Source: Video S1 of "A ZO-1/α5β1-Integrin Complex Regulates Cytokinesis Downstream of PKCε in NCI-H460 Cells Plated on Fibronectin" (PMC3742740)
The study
The authors use NCI-H460 cells, a human non-small cell lung cancer line, plated on fibronectin, to test whether the tight junction protein ZO-1, the fibronectin receptor α5β1-integrin and the kinase PKCε have a role in cell division. They use silencing, mutant proteins and fixed and live imaging.

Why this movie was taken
It is part of the first description of ZO-1 in dividing cells, before any silencing. Live cells express ZO-1 tagged with GFP; no other treatment is stated. There is one greyscale panel, and brighter means more GFP-ZO-1. There is no separate DNA, membrane or actin marker. Imaging was by spinning disc confocal, probably with a 63× oil objective as for the matching figure; whether frames are single sections or projections is not certain. The printed clock (h:min:s) runs from 00:00:00 to 01:52:40 over 105 frames, about 65 s apart if evenly spaced. No scale bar is visible in the first or last frame. The green strip at the right edge is not explained and is probably an export artefact.

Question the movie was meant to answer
Where is GFP-ZO-1 in the cell during division, and does its distribution change over time?

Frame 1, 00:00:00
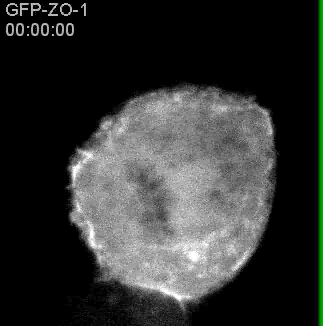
The cell appears to be in mitosis, at metaphase or already in anaphase: it is rounded, shows no outlined nucleus, and has an irregular band that excludes GFP-ZO-1, as condensed chromosomes would. The band lies to one side of a brighter central zone, with only a diffuse dim area on the other side, so it could be a single tilted plate or the clearer of two separating sets. Without a DNA marker this stays an inference.

ZO-1 is a scaffold that, in epithelia, links tight junction membrane proteins to actin. In this lung cancer line, it has also been tied to α5β1-integrin, the fibronectin receptor, with PKCε as a candidate regulator. A dividing cell rounds by stiffening its actomyosin cortex while keeping some hold on the matrix, then segregates its chromosomes and pinches in two. The movie asks where ZO-1 sits through those steps.

At this moment much of the GFP-ZO-1 is spread through the cytoplasm, and a further pool lines the cell edge in uneven stretches. It is strong along one flank and along the border with a much dimmer neighbour, where a cell–cell contact could recruit it; small ruffles or folded membrane may add to the edge signal. One bright cytoplasmic spot lies beyond one end of the band, perhaps a vesicle or an aggregate of the expressed protein. No furrow is visible, so this is a pre-cleavage baseline.

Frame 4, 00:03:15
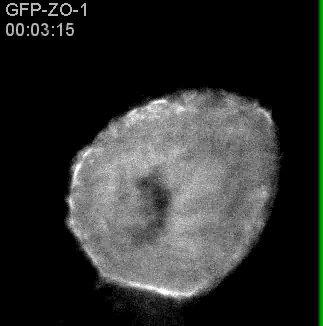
The chromosomes have probably already separated, or are just doing so. The GFP-ZO-1-excluding band turned from a ragged, tilted strip into a compact crescent, its ends bent toward the nearer cell edge, by about 2 min, and it then deepened. It did not travel toward that edge. A much fainter dim strip lies about two fifths of the cell's width away, beyond a bright, streaked zone, and this spacing is the same from the first frame on. Two chromosome sets flanking a spindle midzone, one of them mostly out of the section, would look like this. A metaphase plate bent by spindle forces beside unrelated thin cytoplasm, or a focus shift, also fits, so anaphase onset is not seen.

The cortex looks smoother. Rough folds and transient bright patches on the flank beside the crescent gave way to a thinner GFP-ZO-1 line, and the line at the neighbour's border stayed strong. The cytoplasmic spot was gone within a minute, so it was mobile, short-lived or left the section. ZO-1 remains cytoplasmic and cortical, with no furrow.

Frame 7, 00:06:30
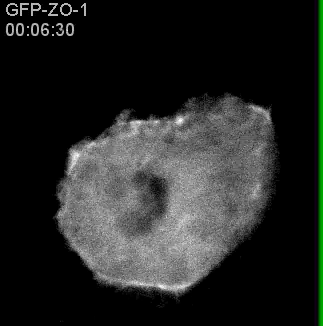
The cell is probably in anaphase and starting to cleave. Its upper flank, convex at 03:15, flattens and then sinks into a shallow dent, while the flank roughly opposite straightens and the pole beyond the crescent pushes outward. Inward pull at mid-cell with outward movement at a pole is what an equatorial actomyosin ring and a softer polar cortex would produce. The dent lies on the crescent's convex side, away from the pole it faces, so this supports reading the crescent as one anaphase chromosome set. Its partner is still only a faint dim strip, and one-sided retraction remains possible.

GFP-ZO-1 forms a bright focus just inside this flank by 04:20, and the edge then draws in to meet it at the dent. Recruitment to the contractile cortex would fit, but so would folded membrane. The polar edge turns ragged and loses its continuous ZO-1 line, apart from a wedge at its shoulder, and a small bleb-like protrusion appears on the upper flank by 06:30. Most ZO-1 remains cytoplasmic.

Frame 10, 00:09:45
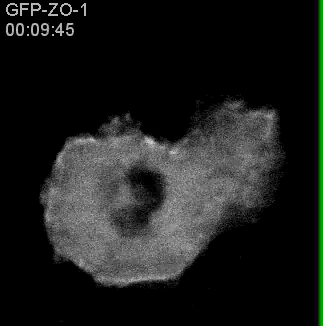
The cell is now in cytokinesis, with a furrow closing from both sides. The dent on the upper flank deepens throughout, while the opposite flank stays nearly straight until about 08:40 and then turns clearly concave. The neck narrows by roughly a third. This makes one-sided retraction unlikely and favours an actomyosin ring ingressing unevenly, as is common in adherent cells. The crescent stays within one future daughter as that daughter's polar edge moves outward. It darkens and nearly doubles in area, so it is not compacting in this section; the plane may cut more fully through the chromosome set, or the set may be starting to exclude ZO-1 as one mass. The other lobe shows no clear second set, perhaps because its dim, blurred edge lies partly outside the focal plane; its apparent smaller size is therefore uncertain.

GFP-ZO-1 does not form a continuous furrow band. The earlier bright focus disperses by 07:35, then smaller foci line the ingressing upper edge, where ZO-1 may join contractile cortex or collect in folded membrane. Beside them the bleb-like protrusion enlarges, probably reflecting cortical pressure. The lower border keeps a thinner line, and most ZO-1 remains cytoplasmic.

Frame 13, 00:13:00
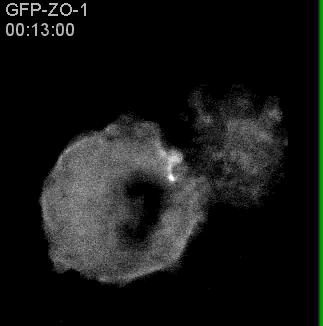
The furrow keeps closing, and ZO-1 now concentrates at its leading edge on one side. The neck narrows by roughly 40%, mostly from the upper flank, as expected of an asymmetrically closing actomyosin ring, and passes half its starting width at about 11 min. In HeLa cells half-closure comes about 15 min after anaphase onset (PMC1853238), so anaphase here may have begun around or before the start of the movie. The separate GFP-ZO-1 foci join by 11:55 into a short, bright hook that follows the cleft inward, ending at its tip in the brightest spot now in the cell. Travelling with the tip favours a link to contractile cortex, since ZO-1 can bind actin, but membrane piling up in the cleft could do the same, and a small bulge beside the hook shows the surface there is folded. The opposite flank has no matching focus.

The near daughter rounds up, and its probable chromosome crescent, now longer and straighter, lies closer to the furrow, mainly because the cortex has moved in. The other daughter grows dim and patchy, with ragged protrusions. It is probably lifting out of focus, so this need not mean ZO-1 loss, and its chromosomes remain unresolved.

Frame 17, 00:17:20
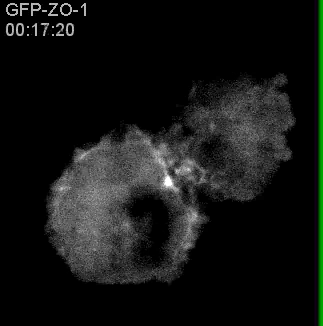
The furrow completes in this section, and ZO-1 condenses into one focus at the division site. The two cytoplasms, still joined by a dim neck at 13:00, are parted by a dark gap along the lower part of the cleft by 15:10, leaving only ruffled material between the upper parts. The GFP-ZO-1 hook first straightens along the near daughter's new face, becomes a bright bar at its inner end by 15:10, then shortens into a compact wedge by 16:15 that holds its place. Shortening in place would fit a contracting actomyosin ring concentrating bound ZO-1, though tightly packed cleft membrane could look similar. A short tail points into the gap; whether it is the intercellular bridge is unresolved.

The other daughter regains an even cytoplasmic signal, which supports the earlier focus reading over ZO-1 loss. A dark area now appears on its furrow-facing side, the best candidate yet for the partner chromosome set, though a vacuole or surface fold remains possible. From 15:10, ruffled, ring-like ZO-1-positive structures appear between the daughters, and small projections roughen the near daughter's edge by 16:15. These probably reflect excess membrane and a relaxing cortex. ZO-1 also strengthens unevenly along the near daughter's lower furrow-side flank.

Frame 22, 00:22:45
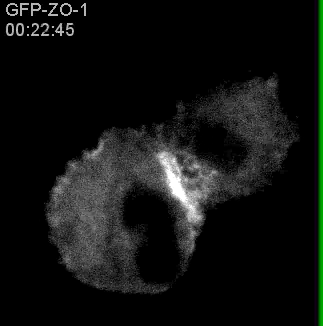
The daughters now press together along a shared face, and ZO-1 builds up there as a broad interface. The bright wedge lengthens along the near daughter's face from 18:25, thickens into an uneven patch by 21:40, and becomes a straight bar by 22:45, as the lower gap between the cells closes. This spread fits a new cell–cell contact recruiting ZO-1, or cortical actin assembling along the cleavage plane. It weakens my earlier idea that the wedge was simply the contracted ring. Overlapping membranes could also add signal, and no bridge or midbody is resolved.

The ring-like structures between the daughters condense into a bright round body by 18:25, which elongates, breaks up and fades into dim ruffles by 22:45. ZO-1 from these folds may join the bar, but no transfer is visible.

The ZO-1-excluding regions enlarge in both daughters and gain smoother outlines, strengthening the case for two chromosome sets. They are probably decondensing into nuclei whose re-forming envelopes exclude ZO-1.

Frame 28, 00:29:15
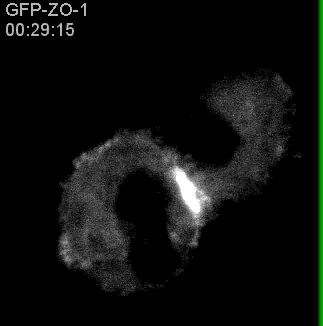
The daughters are consolidating their shared boundary, and ZO-1 gathers into one dense plaque there. Between 22:45 and 24:55 the GFP-ZO-1 bar loses its faint ends, shortening overall by about a fifth, while its saturated core thickens and grows about 40% longer. It then holds its place and shape to 29:15 while the ruffles beside it thin out. ZO-1 is therefore concentrating within the middle of the contact more than spreading along it. Actomyosin tension compacting a young junction, or ZO-1 clustering around the closing bridge, would fit. The core is saturated, so its total gain in ZO-1 cannot be judged, and no midbody is resolved.

The cytoplasmic pool dims by about 30% in the near daughter and about 10% in the far one, through recruitment to the plaque, bleaching or a changing section.

The ZO-1-excluding regions keep enlarging, consistent with swelling nuclei. In the far daughter the region now opens to the upper edge, so thin, out-of-focus or faint cytoplasm probably adds to it. The near daughter's rounded outer flank draws in and becomes angular, with small ZO-1 patches at its corners by 29:15, perhaps early reshaping.

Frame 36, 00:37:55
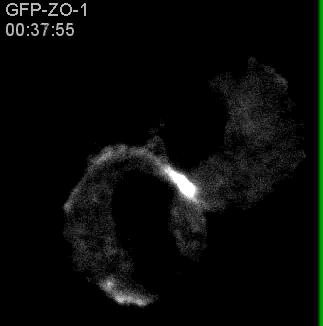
The daughters keep their ZO-1 plaque in place while it turns and the rest of their signal fades. The saturated GFP-ZO-1 rod loses about a quarter of its length, mainly from its lower end, and tilts into line with the near daughter's upper edge. A thinner ZO-1 line there sharpens until the two look continuous, and that edge draws inward into a smooth arc. A contractile actin cable anchored at the young junction would explain this, though a turning cell–cell interface could too. Over the same minutes the cytoplasmic signal falls by more than half in the near daughter and by about 40% in the far one, so bleaching or drift could shrink the rod as well as compaction could.

ZO-1 at the free cortex is transient: a patch brightens on the near daughter's outer flank at 33:35 and fades, a line follows lower down, and a bright rim forms at its lower tip by 37:55, perhaps ruffling.

The far daughter's outer reach hardly changes, so its fan shape is no evidence of spreading: faint cytoplasm is dropping out of view around its ZO-1-excluding region. The near daughter loses the thin rim closing its own dark region in the same way, so neither area is all nucleus.

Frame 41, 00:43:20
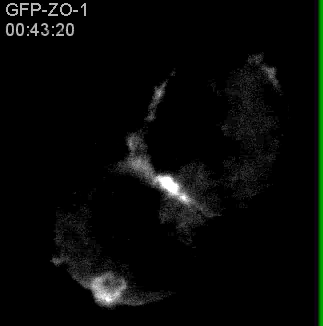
The daughters keep ZO-1 at their boundary and gather it at two free edges while their cytoplasmic signal nearly disappears. The saturated GFP-ZO-1 plaque shrinks, and a thinner line extends from its lower end along the shared face by 42:15, as if the contact were lengthening or ZO-1 were spreading from the plaque. Its upper end widens into a dimmer wedge from 41:10. Cytoplasm in both daughters falls by more than half, and about a third of it no longer registers, so general fading contributes to the plaque's loss of size and says nothing about spreading.

The ZO-1 arc along the near daughter's upper edge fades from 39:00 and is almost gone by 43:20. My proposed actin cable was therefore transient at best. Meanwhile, against the general fading, the far daughter gains a ZO-1 streak on its opposite free margin, first patchy at 40:05, then a line almost reaching the wedge. This margin places the ZO-1-excluding region inside that cell, where nucleus plus faint cytoplasm could account for it.

At the near daughter's lower tip, separate foci draw together by 41:10 and form a closed ring by 43:20, probably a circular ruffle or forming macropinosome, though a bleb is possible.

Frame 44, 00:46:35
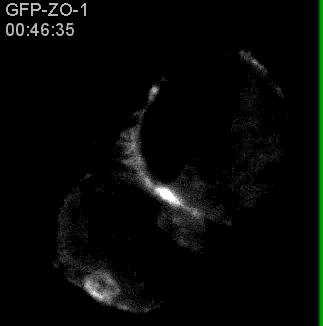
The daughters keep one ZO-1 plaque at their contact while a continuous ZO-1 line forms from it along the far daughter's margin. The saturated GFP-ZO-1 core loses about a third of its area, but the cytoplasm fades at a similar rate, and about half or more of it no longer registers, so this need not mean loss from the junction. By 44:25 the free-margin streak meets the dim wedge at the plaque's upper end, and by 46:35 they form a smooth arc around the far daughter's ZO-1-excluding region. Actin-linked cortex spreading from the junction would explain this, though ZO-1 could also assemble locally along the margin. At 46:35 the wedge fans into fine outward spikes, probably small protrusions or retraction fibres, while the streak's far end shrinks to a focus.

The near daughter's outer flank smooths, and a thin ZO-1 rim extends up it by 45:30, consistent with a reforming cortex. Its tip ring persists with little change in size: a bright patch shifts from base to outer side, then evens out and dims. That lifetime makes a simple bleb less likely, and still favours a circular ruffle or macropinosome; uptake is not shown.

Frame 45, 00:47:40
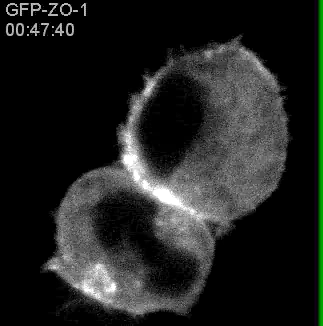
The daughters have not refilled with ZO-1: signal rises throughout both cells in one frame, too fast and uniform for synthesis or release from the junction, so an exposure, display or focus change is likely. Both outlines match those of the previous minute wherever they could be seen, so the cells did not change size either. Most of the earlier dimming was therefore probably bleaching or faint signal falling out of view, not recruitment.

Both daughters prove compact, with short surface spikes, and keep a large soluble ZO-1 pool. The far daughter has one oval ZO-1-excluding region beside its arc, consistent with a nucleus. The near daughter's is elongated and two-lobed, perhaps a bent nucleus or a nucleus plus vacuole.

The plaque stays in place. Above it, the spiky wedge becomes a tighter line with bright foci, the largest where the two cell edges meet. Junctional clustering or folded membrane could explain this, though focus may contribute. The near daughter's tip ring is still present but angular and uneven in this section.

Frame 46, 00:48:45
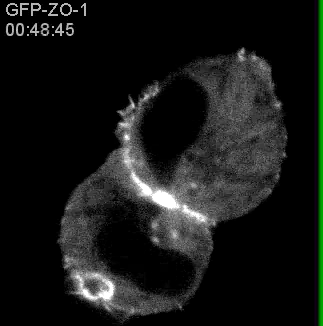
The daughters probably changed little in this minute; a focus shift likely accounts for much of the difference, because ZO-1 structures sharpen throughout both cells as the cytoplasmic signal partly dims. The near daughter's tip ring is smooth and closed around a dim centre. Its persistence still fits a circular ruffle or large macropinosome.

At the boundary, GFP-ZO-1 resolves into a compact saturated oval flanked by thinner, beaded segments. This looks like one dominant cluster within a discontinuous young contact, though it could also surround an unresolved bridge. The near daughter's edge now meets its sister farther up, perhaps because the contact is lengthening. Beyond it, the far daughter's arc breaks into spikes, consistent with small actin-based protrusions.

The near daughter's two-lobed dark region now reads as one curved area, favouring a bent nucleus. Three small ZO-1 foci lie in its concavity, possibly vesicles near the centrosome, but neither is marked.

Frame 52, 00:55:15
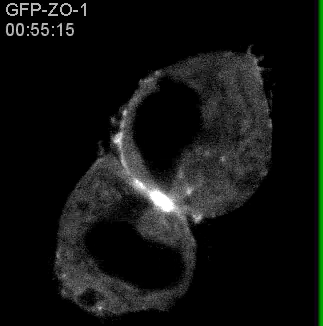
The daughters keep their ZO-1 plaque while the contact around it shortens from both ends. The lower beaded GFP-ZO-1 segment fades at 50:55, reappears as a thin line at 52:00 and is gone by 53:05; by 55:15 a cleft reaches inward toward the plaque, leaving a focus at the far daughter's corner. At the upper end the near daughter's edge slides back down its sister's margin. This weakens my suggestion of a lengthening contact. The cells may be peeling back to their strongest attachment, an adhesive cluster or an unresolved bridge, though a focus change could also thin the segment. Small ZO-1 foci appear in the far daughter's cytoplasm beside the plaque by 54:10, probably vesicles.

The near daughter's tip ring loses most of its ZO-1 within about two minutes: it breaks up at 49:50 and is reduced to scattered foci from 50:55, yet its dim centre persists. Newly sealed macropinosomes shed an actin coat (PMC8590015), so this favours that reading over a ruffle, although a surface pit would look similar.

The far daughter's arc smooths and dims as its outer flank draws inward, and fine spikes, probably retraction fibres, appear at its outer corner. Both presumed nuclei persist, the near one still curved.

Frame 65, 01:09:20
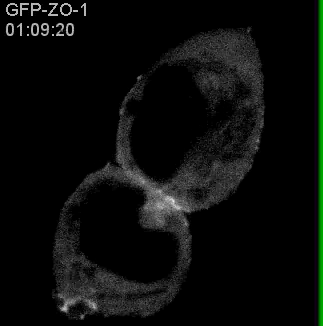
The dominant ZO-1 plaque disappears from this section while the daughters stay attached, either because it is dismantled or because the plane leaves it. The saturated GFP-ZO-1 oval first stretches toward the upper contact at 57:25, resolves into two foci by 59:35 to 01:02:50, then gives way to dim beads by 01:07:10 and a thin, unsaturated line at 01:09:20. The cytoplasm dims by only about a fifth, so bleaching alone cannot explain it. A relaxing contractile cluster or a maturing contact spreading its ZO-1 would fit; so would slow drift, since the nuclear profiles and the far daughter's outline change too. Abscission cannot be judged without a visible bridge. The lower cleft does not advance, so my peeling idea is weakened.

The near presumed nucleus grows by about a third in profile, through swelling or a different level of section. It curves around a ZO-1-rich pocket facing the contact, possibly the centrosome region. The far one's boundary blurs into dim, granular cytoplasm, and that daughter's spikes mostly disappear.

The near daughter's tip cavity persists, then regains a ragged ZO-1 rim at 01:09:20, apparently at the cell edge. This weakens the sealed-macropinosome reading and favours a surface pit or renewed ruffling.

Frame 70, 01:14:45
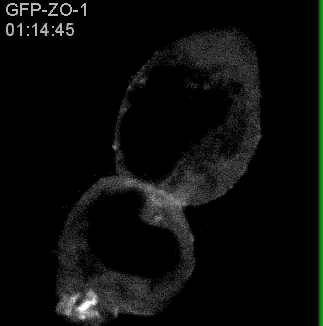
The near daughter now concentrates ZO-1 at its pole farthest from the sister, while the contact shows little of it in this section. The ragged GFP-ZO-1 rim at that tip thickens with small projections by 01:10:25, becomes a saturated clump by 01:11:30, then changes every minute, from loop and bar to paired foci to a broader lobed patch. Filling of the cavity and this rapid turnover argue against a stable surface pit and favour actin-driven ruffling, perhaps as the cell starts to re-spread; the edge has not clearly advanced, and folded membrane adds signal.

At the contact, a focus that flickers until 01:12:35 gives way to a dim, diffuse band. No transfer of ZO-1 from contact to tip is visible, and the daughters stay attached. A small focus comes and goes in the near nucleus's pocket, perhaps a vesicle or centrosomal material crossing the focal plane.

The far daughter's ZO-1-excluding region extends into previously dim, granular cytoplasm, so organelles or faint signal lost from display may contribute more than nuclear growth.

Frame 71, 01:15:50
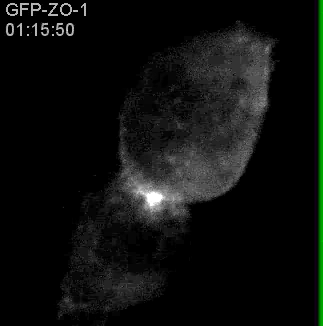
The daughters probably still hold a dense ZO-1 cluster at their contact, and the imaging plane has moved to cut through it. In one frame a compact, saturated GFP-ZO-1 focus appears where only a dim band lay. At the same time the near daughter turns faint and blurred, both presumed nuclei lose their sharp outlines under haze, and the near daughter's tip clump nearly vanishes. So many simultaneous changes across both cells point to a new focal height rather than fresh recruitment, though rapid re-clustering at the contact cannot be excluded.

This favours the second reading of the plaque's loss after 57 min, that it left the section at least in part. The focus lies about one focus-length along the shared face from where the last beads were, as a cluster on a tilted face would, but it could also be another part of the contact. Likewise, the tip clump's loss is not evidence that ruffling stopped.

ZO-1 therefore seems concentrated at a limited height of the shared face, as a localized junction or material around an unresolved bridge would be. The far daughter's outer pole again shows fine spikes, probably retraction fibres or small protrusions, so their earlier absence may also have been a matter of plane.

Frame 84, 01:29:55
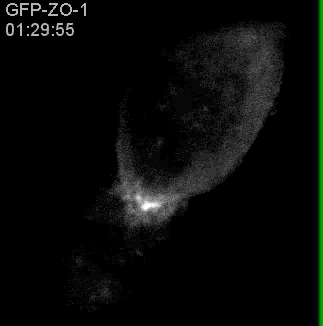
The daughters hold their dense ZO-1 cluster at the contact for this whole interval while the far daughter reshapes around it. The saturated GFP-ZO-1 focus becomes a short bar by 01:18:00, keeps its position, and thins only toward 01:29:55, leaving a small, angled, beaded core. This persistence supports the idea that the plaque had left the section rather than been dismantled. The late thinning could be gradual dispersal, bleaching or drift.

The far daughter changes from rounded to tapered: from about 01:22 its lower flank straightens toward the contact, and its outer pole shifts slightly outward. Tension between a spreading pole and an anchored junction would explain this, though a different cross-section could contribute.

The near daughter fades almost to scattered foci, except for a diffuse collar by the plaque. It dims more than its sister, so bleaching alone is insufficient; its body probably lies outside the plane, perhaps flattening. Shifting puncta within the far daughter's dark region suggest that not all of it is nucleus in this section. No bridge is resolved.

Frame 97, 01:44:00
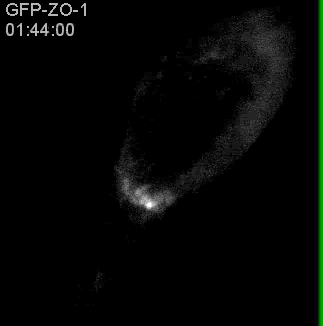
The daughters still keep ZO-1 at one fixed point of their contact, but the cluster there is shrinking. The GFP-ZO-1 bar is solid again at 01:34:15, so the thinning I noted at 01:29:55 was not the start of steady dispersal. After 01:37:30 it contracts to a small focus, losing more than half its area while the far daughter's cytoplasm dims only slightly, so bleaching alone is insufficient. Meanwhile the diffuse collar fades on the near daughter's side, and patchy ZO-1 becomes clearer along the far daughter's corner, where a faint, rounded protrusion, probably a bleb or ruffle, had appeared at 01:34:15. Redistribution along that cortex is possible, but drift could also do this. A faint, beaded streak runs from near the plaque into the near daughter from 01:39:40, is longest at 01:40:45, shortens to a stub at 01:41:50 and has largely gone by 01:44:00. It could be a bridge, a fibre or that cell's edge.

The far daughter keeps tapering: its outer pole extends and its lower flank draws in, consistent with spreading against an anchored contact. Its ZO-1-excluding region loses its inner puncta and becomes evenly dark, which fits a nucleus, though falling signal may hide cytoplasm. The near daughter is almost invisible except for a brief ZO-1 flare at its outer tip at about 01:35.

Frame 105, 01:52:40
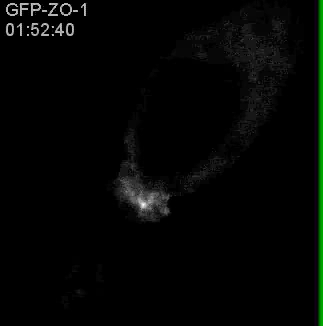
The daughters end the movie with ZO-1 still concentrated at the remnant of their division site. The GFP-ZO-1 focus barely moves and no longer shrinks clearly, so the contraction I noted after 01:37:30 has slowed, though the focus dims in the last minutes. A diffuse ZO-1 patch persists around it while the far daughter's cytoplasm fades. Bleaching and drift could explain the overall fading, but the uneven loss suggests that ZO-1 is retained locally, probably on junctional or cortical actin.

The patch's free corner is restless: a small lobe juts out at 01:47:15, changes shape, and is a rounded knob set off by a notch at 01:52:40. This probably reflects ruffling or blebbing beside the contact. The far daughter keeps its tapered shape and smooth ZO-1-excluding region, consistent with an interphase nucleus. The near daughter shows only a faint, brief arc at its outer tip. No bridge is resolved, so abscission remains undetermined.

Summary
ZO-1 is a scaffold that can link membrane proteins to actin, so its position may follow contractile cortex and adhesions. At 00:00 the cell was rounded and in metaphase or already in anaphase, with GFP-ZO-1 in the cytoplasm and along uneven stretches of cortex. Between about 06:30 and 15:10 a furrow closed, mainly from one flank, as an asymmetrically contracting actomyosin ring would. ZO-1 foci on that flank merged and travelled inward, ending as a compact wedge at the division site by 16:15. The daughters then pressed together, and by 22:45 ZO-1 formed a bar along their shared face that condensed into a dense plaque by about 25 min. Regions excluding ZO-1 enlarged and smoothed, probably as nuclei re-formed. The plaque left the section or broke up between 57 and 69 min, and a dense cluster was there again at 01:15:50 with a probable focus change. It later shrank, yet marked the contact at 01:52:40. ZO-1 also appeared transiently at free edges, probably in ruffles. Abscission was never resolved; in a control-silenced cell of this line from the same study, the daughters were joined by a narrow bridge at 40 to 50 min and looked apart by about 70 min.

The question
The movie answers partly. Localization clearly changes: cytoplasm and patchy cortex (00:00:00), a focus at the closing furrow (13:00 to 17:20), then a dense contact plaque (22:45 to about 57 min) that is seen again from 01:15:50 and remains in reduced form at the end (01:52:40). A soluble pool is present wherever the cell bodies lie in the section. Changes in amount are not reliable: cytoplasmic signal falls almost to nothing by 46:35, jumps back in one frame at 47:40, and is also affected by saturation and focus shifts. The apparent plaque loss by 01:09:20 is the main ambiguity. Without membrane, actin or midbody markers, ring, junction, bridge and folded membrane cannot be separated. One cell expressing tagged protein shows where ZO-1 can go, not that division needs it.

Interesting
1. ZO-1 accumulated on the faster-closing side of the furrow, with no matching focus opposite. It might mark or reinforce stronger contractility, or simply collect in folded membrane. Confidence: moderate for the asymmetry, low for the cause. Test: image ZO-1, myosin II and a membrane dye in 3D, then inhibit myosin once the furrow has formed.

2. The near daughter's pole far from its sister formed a ZO-1 ring by 43:20, lost most of it by about 51 min, and regained a ragged rim at 01:09:20. This could be repeated ruffling or macropinocytosis. Confidence: high that the structure formed, low on its identity. Test: fluid-phase dextran uptake with an actin marker.

3. The near daughter's presumed nucleus curved around a ZO-1-rich pocket facing the contact (01:09:20). The centrosome may sit there, polarized toward the division site. Confidence: moderate for the shape, low for the centrosome. Test: DNA and centrosome markers, with microtubules depolymerized after cleavage.

